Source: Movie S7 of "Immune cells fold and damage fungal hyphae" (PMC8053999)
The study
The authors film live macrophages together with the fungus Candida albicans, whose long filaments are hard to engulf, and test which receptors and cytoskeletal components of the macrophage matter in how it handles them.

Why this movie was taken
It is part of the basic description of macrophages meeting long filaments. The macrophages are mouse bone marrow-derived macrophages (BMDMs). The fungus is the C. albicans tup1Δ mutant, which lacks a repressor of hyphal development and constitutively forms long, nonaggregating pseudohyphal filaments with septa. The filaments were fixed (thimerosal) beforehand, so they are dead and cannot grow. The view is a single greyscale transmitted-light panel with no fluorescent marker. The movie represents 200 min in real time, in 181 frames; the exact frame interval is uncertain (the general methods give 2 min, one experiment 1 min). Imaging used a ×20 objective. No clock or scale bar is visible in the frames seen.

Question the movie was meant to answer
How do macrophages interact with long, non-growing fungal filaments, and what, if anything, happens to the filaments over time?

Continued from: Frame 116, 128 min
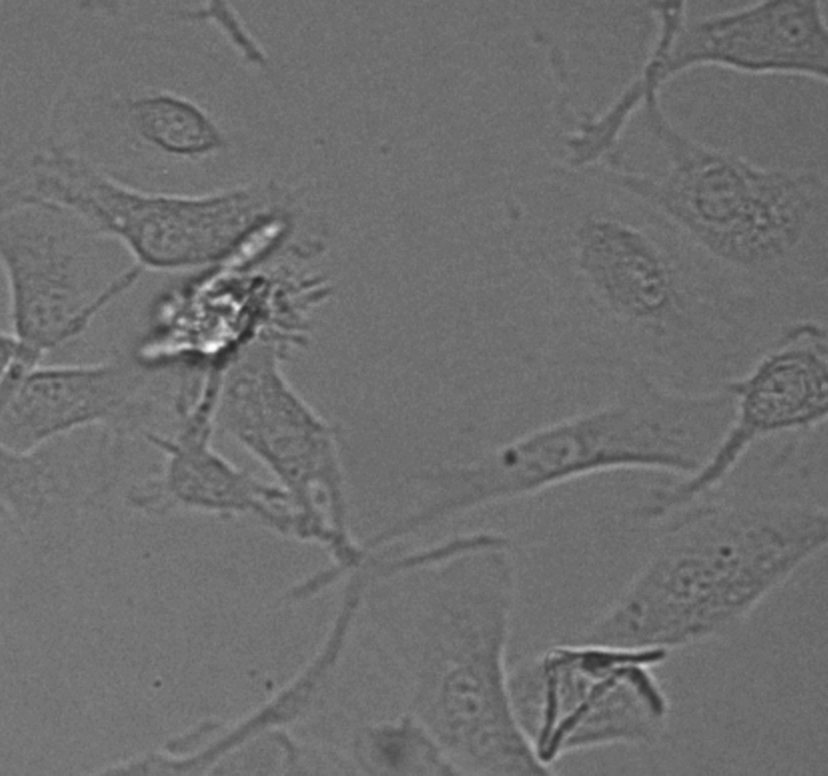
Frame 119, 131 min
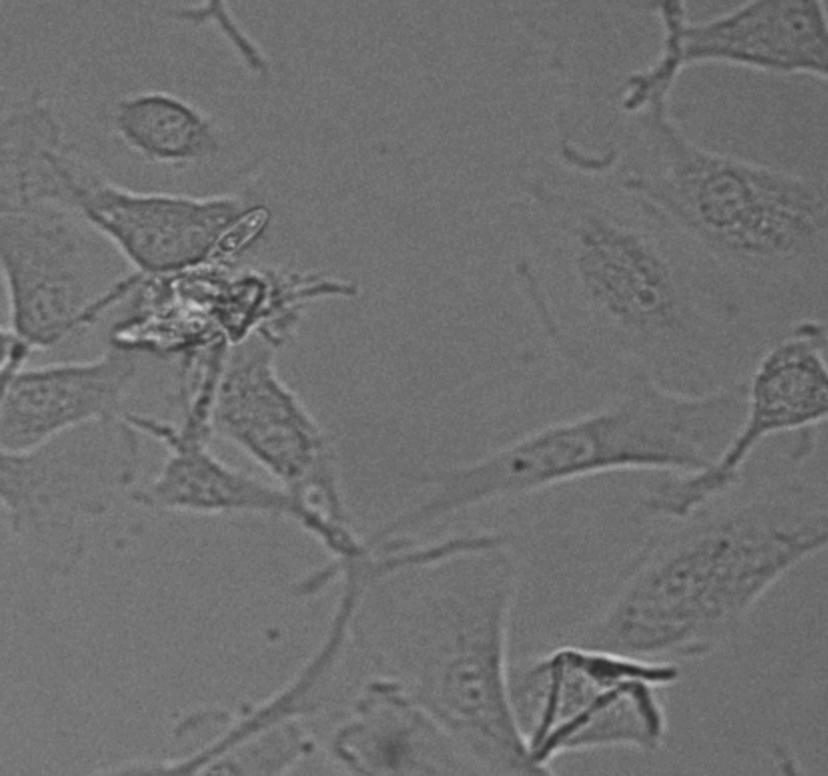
The first macrophage loosens and flattens again without releasing its fungus, another relaxation after packing. Its refractile body dims and extends on the side opposite the spikes. The protruding fungal end settles into focus by 130 min, showing a walled, rounded tip with material inside; this suggests it has tilted down toward the dish, though focus drift may contribute. The second prong stays out and angular dark outlines, probably folded segments, emerge near the spikes, so the load remains bunched and incompletely enclosed.

Between 130 and 131 min one spike's tip advances well beyond its previous position. A passive retraction fibre should not do this, so at least that spike is probably an actin-driven filopodium, and my previous note was too general.

The second macrophage's fungal frame turns slightly but stays folded with its arm overhanging, suggesting that tightening has paused. Nearby, an uninvolved macrophage abruptly withdraws a long process after 130 min, probably as its adhesion fails, so rapid contraction is not exclusive to fungus-handling cells.

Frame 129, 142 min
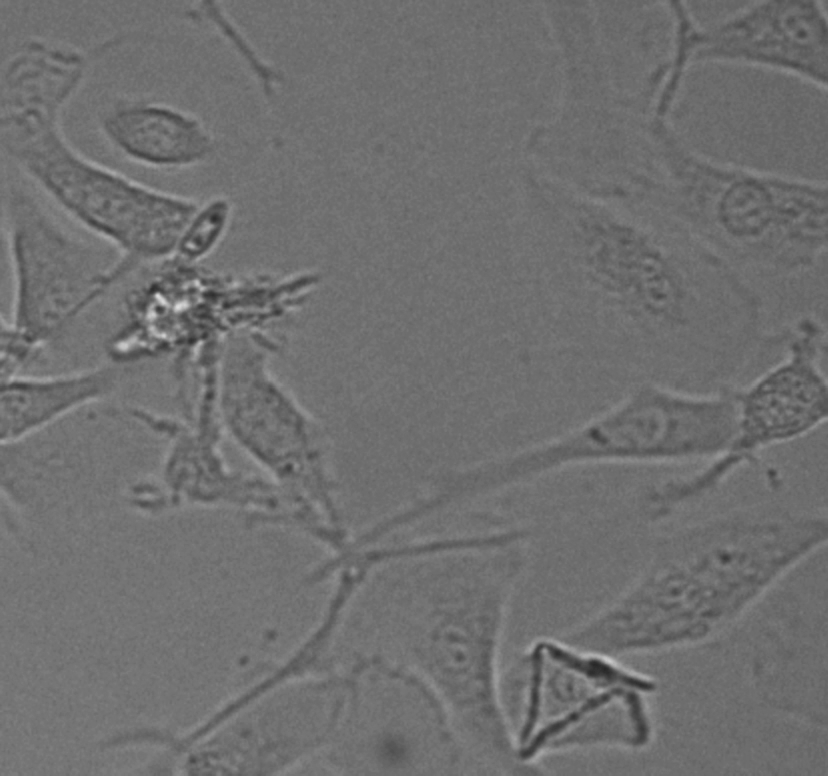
The first macrophage keeps its fungal load packed but rebuilds the edge around it. By 137 min its refractile core is rounder and the angular outlines near the spikes are no longer distinct, while several spikes spread and then align into a brush, consistent with new actin bundles forming as cortical tension gathers the core. The neighbouring macrophage withdraws from the core and elongates away, with ruffles at its far end by 142 min, yet its near tip stays beside the exposed fungal segment, which turns steeper. It may therefore be gripping and pulling that segment. Whether the segment is still joined to the load is unclear, because its base cannot be resolved. The opposite prong also remains outside, so enclosure is still incomplete.

The second macrophage reshapes its frame again after its pause, mainly between 134 and 137 min: the upper hinge closes slightly as the lower corner opens, and the arm's overhang shortens. This uneven motion suggests pulling between separate grips rather than uniform squeezing, and the arm remains joined, with no visible break.

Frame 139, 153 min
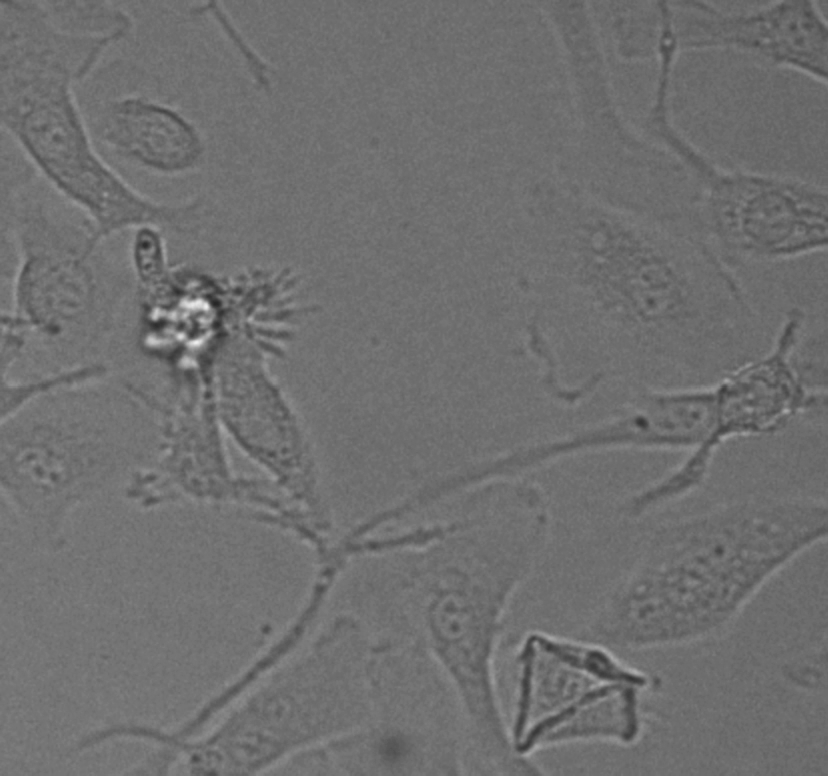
The first macrophage turns its packed fungal load almost as one piece while contracting into a tighter ball. The upper fungal end swings past upright to lean the other way, and the opposite prong rotates in the same sense, moving fastest between 146 and 150 min. This shared turn suggests that the segments remain joined or are firmly clamped together, easing my earlier doubt about the upper end. By 153 min the core is rounder and more refractile and the prong barely projects, probably because actomyosin draws it in, although tilt could hide some of its length. The spike brush opens into a radial fan, consistent with filopodia or retraction fibres bracing the contraction.

The upper neighbour spreads a thin edge past the fungal tip by 153 min and may still tug it. Another neighbour meets the prong around 144–146 min but then withdraws, so it gains no lasting hold.

The second macrophage's frame stays folded with little net change, indicating stable retention. Enclosure remains incomplete in both cells.

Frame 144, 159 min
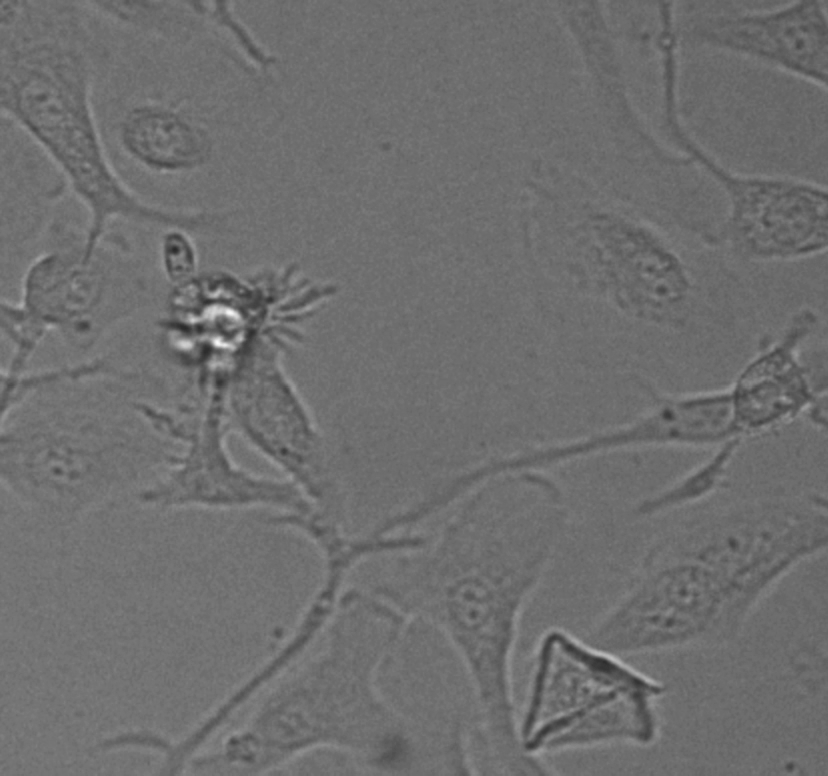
The first macrophage stops turning its fungal load and holds it in a tight, refractile ball, while tension appears to build in the macrophage attached below. That neighbour's body draws into a concave-sided triangle, its beaded stalk to the ball becomes more distinct, and the gap beside it widens, mostly by 157 min. This suggests adhesion at both ends with actomyosin pulling between them, although which cell pulls harder is unclear. Short processes stand out along its receding side, probably retraction fibres.

The exposed upper fungal end becomes modestly shorter as the ball's granular margin approaches its base. Membrane may be creeping over it, but tilt could look the same, so progress in uptake is unproven. The radial spikes gather into fewer, thicker bundles, and one projects farther from 157 min, favouring active actin bundling over passive bracing alone.

The second macrophage's frame tilts slightly yet stays folded and joined, so its hold persists. Neither load straightens or visibly breaks.

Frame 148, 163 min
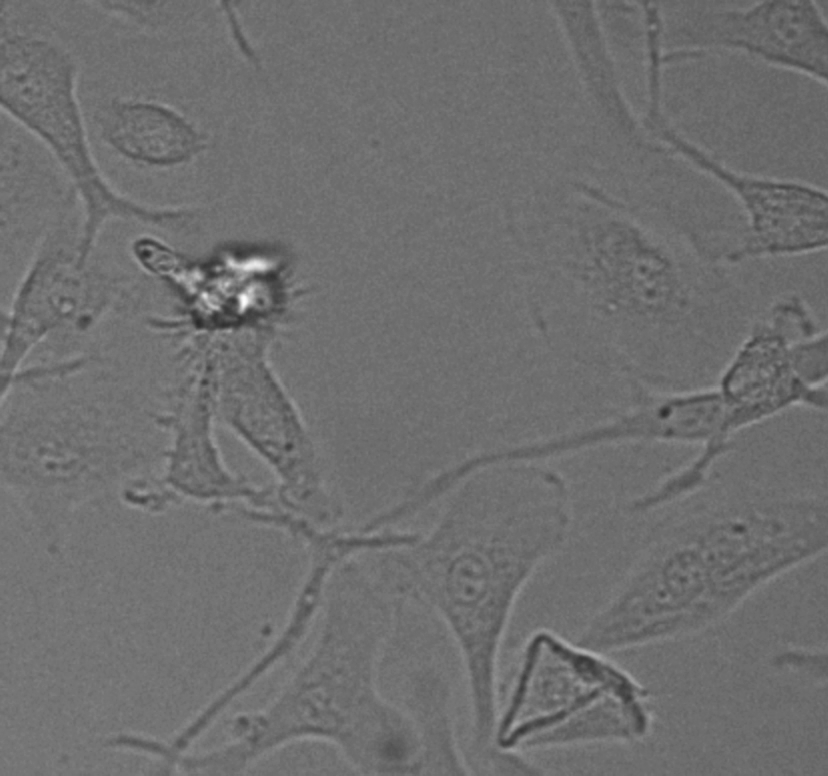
The first macrophage resumes turning its fungal load while shifting away from the cells attached below, so its hold at 159 min was only a pause. The exposed fungal end swings from nearly upright to a steep lean, fastest after 161 min. Once stage shifts are discounted, its tip travels outward farther than its base, as the body moves the opposite way. It therefore turns about a point near the cell rather than hanging from its tip, and torque from inside the macrophage is enough to explain it. More of the segment now shows, so the membrane creep I suggested was either mostly tilt or has reversed.

The ball advances toward its spike fan. One spike's tip holds through 162 min and then draws in, consistent with a filopodium that gave traction before releasing or being absorbed. Spikes standing out on the trailing side by 163 min are probably retraction fibres.

The lower macrophages stay attached and stretch after the ball, and the triangular one narrows and pulls its outer corner into a curled, ruffled end. The ball may thus be pulling against them. The second macrophage's frame stays folded, its arm's overhanging tip becoming thin and pale.

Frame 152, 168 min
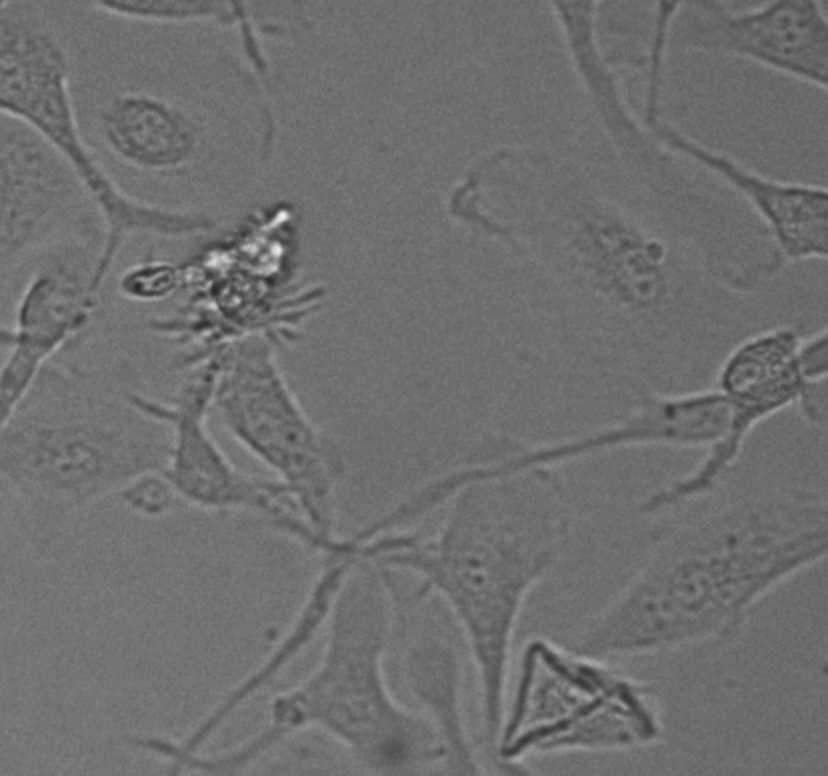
The first macrophage relaxes from its tight ball into a flatter, angular body without letting its fungal load straighten, another round of loosening after contraction. Its refractility falls mainly between 163 and 166 min as a bright-tipped peak rises on the far side from the exposed fungal end, perhaps a packed segment levering membrane outward, although a cell protrusion is possible. The exposed fungal end keeps turning, from a steep lean to roughly level by 166 min, then dips slightly, again as torque from inside the macrophage would turn it.

The spikes advance slightly by 164 min, then lengthen as the body edge recedes from nearly stationary tips, so most are probably retraction fibres still stuck to the dish. The triangular neighbour narrows, leaving its curled corner as a rounded knob beside it, consistent with continued contraction under tension.

The second macrophage starts folding again. Its outer arm swings inward off the forked end, the upper hinge closes from nearly 80° to about 65°, and the overhang beyond the cell disappears by 165–168 min. The cell's margin now runs outside the arm, so contraction is bringing the last long free arm within its outline, although enclosure cannot be judged. Neither load is visibly broken.

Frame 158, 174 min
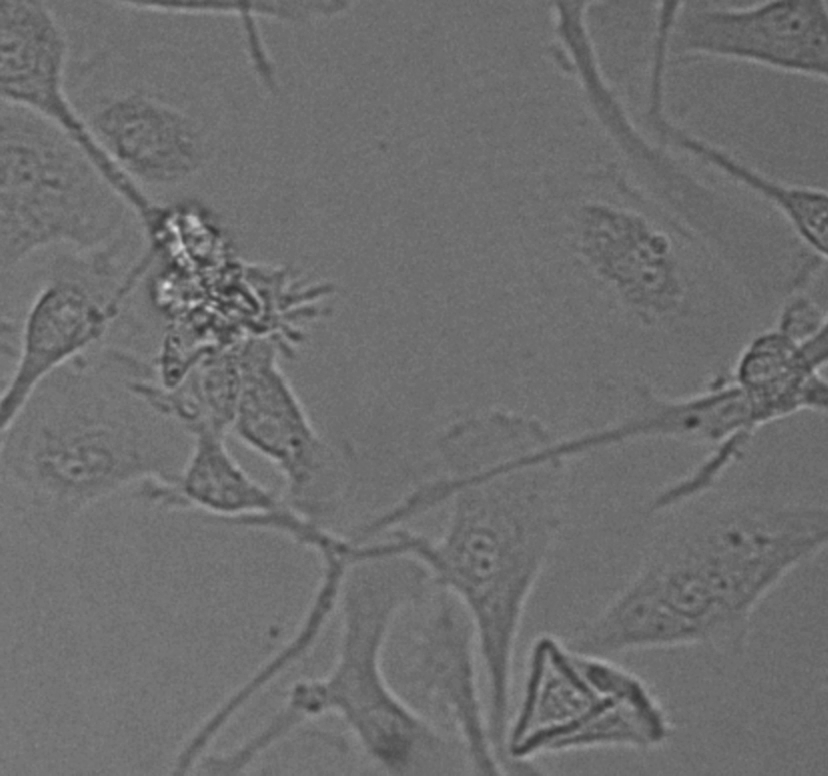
The first macrophage is still turning its fungal load, then pauses against its upper neighbour. The exposed fungal end swings from level to pointing steeply down, mostly by 172 min, then nearly holds. The bright peak on the opposite side turns the same way, favouring a packed segment joined to or clamped with the rest over an independent cell protrusion. Uneven actomyosin pulling on anchored segments could supply the torque.

By 171 min the peak meets the neighbour's side process, and by 174 min that cell's branch point abuts the body while its stalk runs straighter, consistent with adhesion under tension, which may help stop the turn. Angular outlines reappear beside the spikes, probably folded segments, so the load has neither straightened nor been fully enclosed.

Below, the larger attached macrophage draws its rear away from the junction of cell processes by 174 min, probably releasing adhesion there while keeping its front contact. The second macrophage keeps folding its filament: the upper hinge closes further, to just under 60°, and the outer arm parts from the fork and comes to end on the middle segment, turning the open frame into a closed triangle. The arm stays joined at its corner, without visible breakage.

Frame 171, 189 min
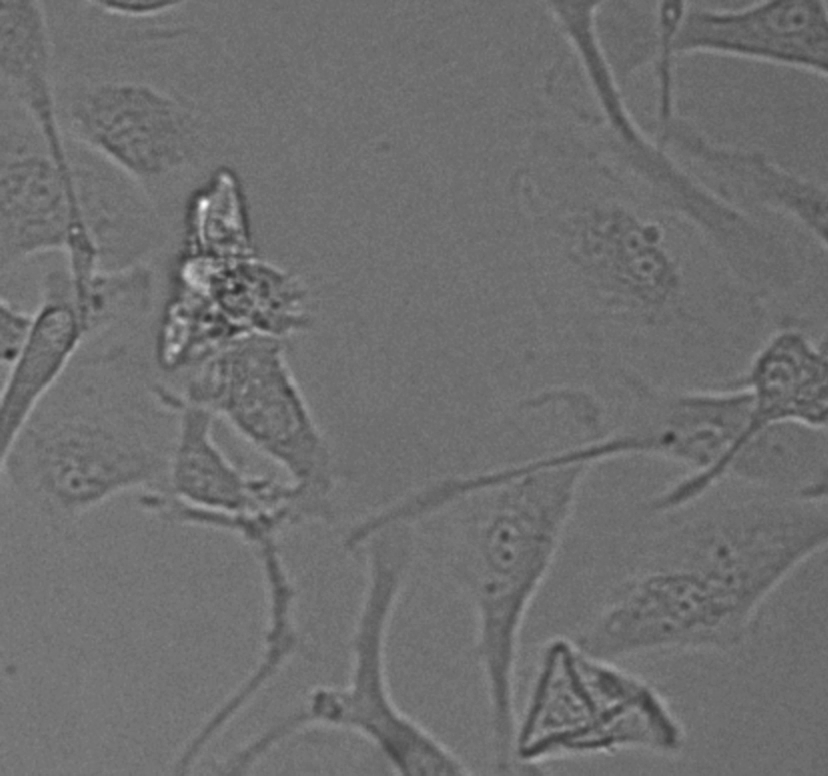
The first macrophage stretches its fungal load outward again as the cells around it let go. Its upper neighbour still abuts it at 182 min, parts from the body by 183–184 min, then recoils and straightens, suggesting its adhesion failed under tension. Afterwards the upper peak stands more upright and the lower fungal end swings slightly outward, a small reversal of the earlier turn. That weakens my idea that the neighbour stopped the turn; it may instead have been pulling the peak over.

By 189 min the peak is an angular, straight-edged prong, probably folded fungal segments with membrane stretched over them. The spikes shorten from 184 min, consistent with retraction or detachment. Below, the junction of cell processes starts to separate at about 178 min, before the upper neighbour lets go, and shifts toward the attached macrophages, as if released from opposing tension.

The second macrophage folds its outer arm right across the middle segment, the upper hinge closing to about 45° by 186 min while the lower one opens toward 60°. Both bends therefore still move, under pulls that differ from place to place. Both loads remain bent without visible breakage, and uptake is still incomplete in the first cell.

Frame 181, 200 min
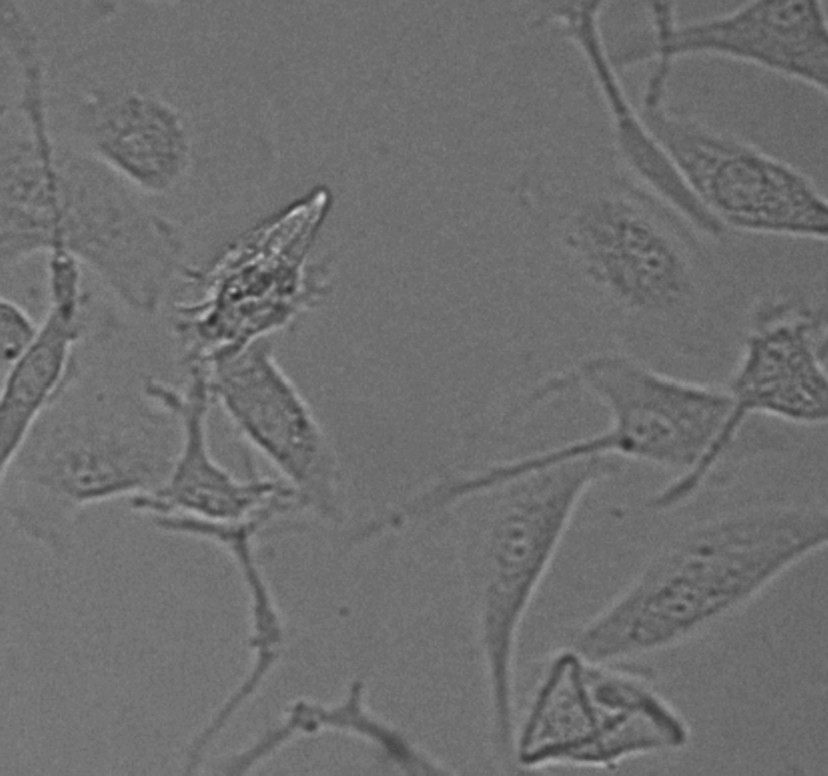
The first macrophage ends the movie turning its fungal load back the way it came while bundling it into a tapered spindle. From 189 to 198 min the upper prong leans over and the lower fungal end swings from downward to sideways, in the same sense and opposite to the earlier turn, so the small reversal after the neighbour let go was the start of a larger one. The ends come to lie along one straight edge with similar overall span, and the prong's two tips merge into one point, consistent with actomyosin drawing segments side by side, although tilt could contribute. Between 199 and 200 min the lower end loses its distinct outline as spikes appear there; membrane may have spread over it, or it tilted away.

A narrow bridge still joins this cell to those below. Elsewhere, an uninvolved macrophage retracts a long process after losing contact at about 194 min.

The second macrophage holds its filament in the tighter fold, with the outer arm still crossing the middle segment at an upper hinge of about 50°. Over 200 min, macrophages repositioned dead filaments and sharply folded them, probably at septa, with no unambiguous breakage or proven complete uptake.

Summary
Macrophages faced targets longer than themselves and handled them by gripping several sites and bending them. The filaments were dead, so their large shape changes must come from outside force, most plausibly macrophage actin extending membrane and actomyosin pulling between grips; neither was labelled here. Macrophages touched two nearly straight, crossing filaments at 0 min and spread along one each by 33 min. The granular macrophage bent one filament's end cell by about 120° at 38 min, a bend that reopened by 50–52 min as the two filaments were drawn into a bundle. It kinked the bundle at about 71 min and packed it into a refractile ball by 82 min, with the lower arm leaving the macrophage below at 74–77 min. It then alternated between flattening (98, 131, 168 min) and contracting (110, 153–159 min), turning the load in one direction and later back, and ended as a tapered spindle. A separate macrophage folded another, branched filament at two hinges within minutes at 106–110 min. One tip slipped past the fork and back (118–124 min) while the two hinges opened and closed out of step, and from about 163 min the cell folded the outer arm inward across the rest, leaving a tight triangle by 186 min that it held to 200 min.

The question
The movie answers this partly. It shows clearly that macrophages move long dead filaments, bend them sharply and keep them folded. The best evidence is the cell with the branched filament: its free arm gains two hinges at 106–110 min with its combined length conserved to within a few per cent, and straight segments still meet at sharp corners at 123, 159 and 200 min. Folding there was progressive, not a single event: the upper hinge narrowed from about 90–100° at 128–134 min to about 45° at 186 min. The granular macrophage shows the same outcome from 71 to 89 min, less legibly. The movie does not show whether the hinges are septa, whether walls crack there, or whether folding leads to full uptake: a fungal end is plainly outside the first cell at 159 min, and the final state is unresolved. Only three cells handle filaments, two of them folding, and nothing here tests receptors or myosin.

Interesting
First, packing came in cycles, with the first macrophage contracting and respreading while keeping its load. This could be a ratchet in which each round improves the grips, or simply repeated failed attempts at closure. I am confident of the cycles but not of their function. Imaging F-actin and myosin II, with acute myosin inhibition between rounds, would test it.

Second, the first macrophage turned its bundle through large angles and reversed after its upper neighbour let go at 182–184 min. Attached neighbours may supply or resist torque, though internal forces could suffice. I am moderately sure of the rotation in depth and unsure of the cause. Laser-cutting the contacts, or filming isolated cells in 3D, would separate these.

Third, sharp bends stayed mobile. The end cell folded at 38 min and straightened again within about 13 min, and in the branched filament the upper hinge opened from under 60° to over 90° and then closed to about 45°, while the lower one closed to about 30° and reopened toward 60°. Junctions may thus act as flexible hinges, whether elastic or already cracked, that the cell must keep loading, rather than as permanent creases. I am confident of the movements, apart from some error from tilt, and unsure of the wall's state. Lysing macrophages after folding and watching for recoil, with wall and septum staining, would distinguish elastic bending, permanent bending and cracking.

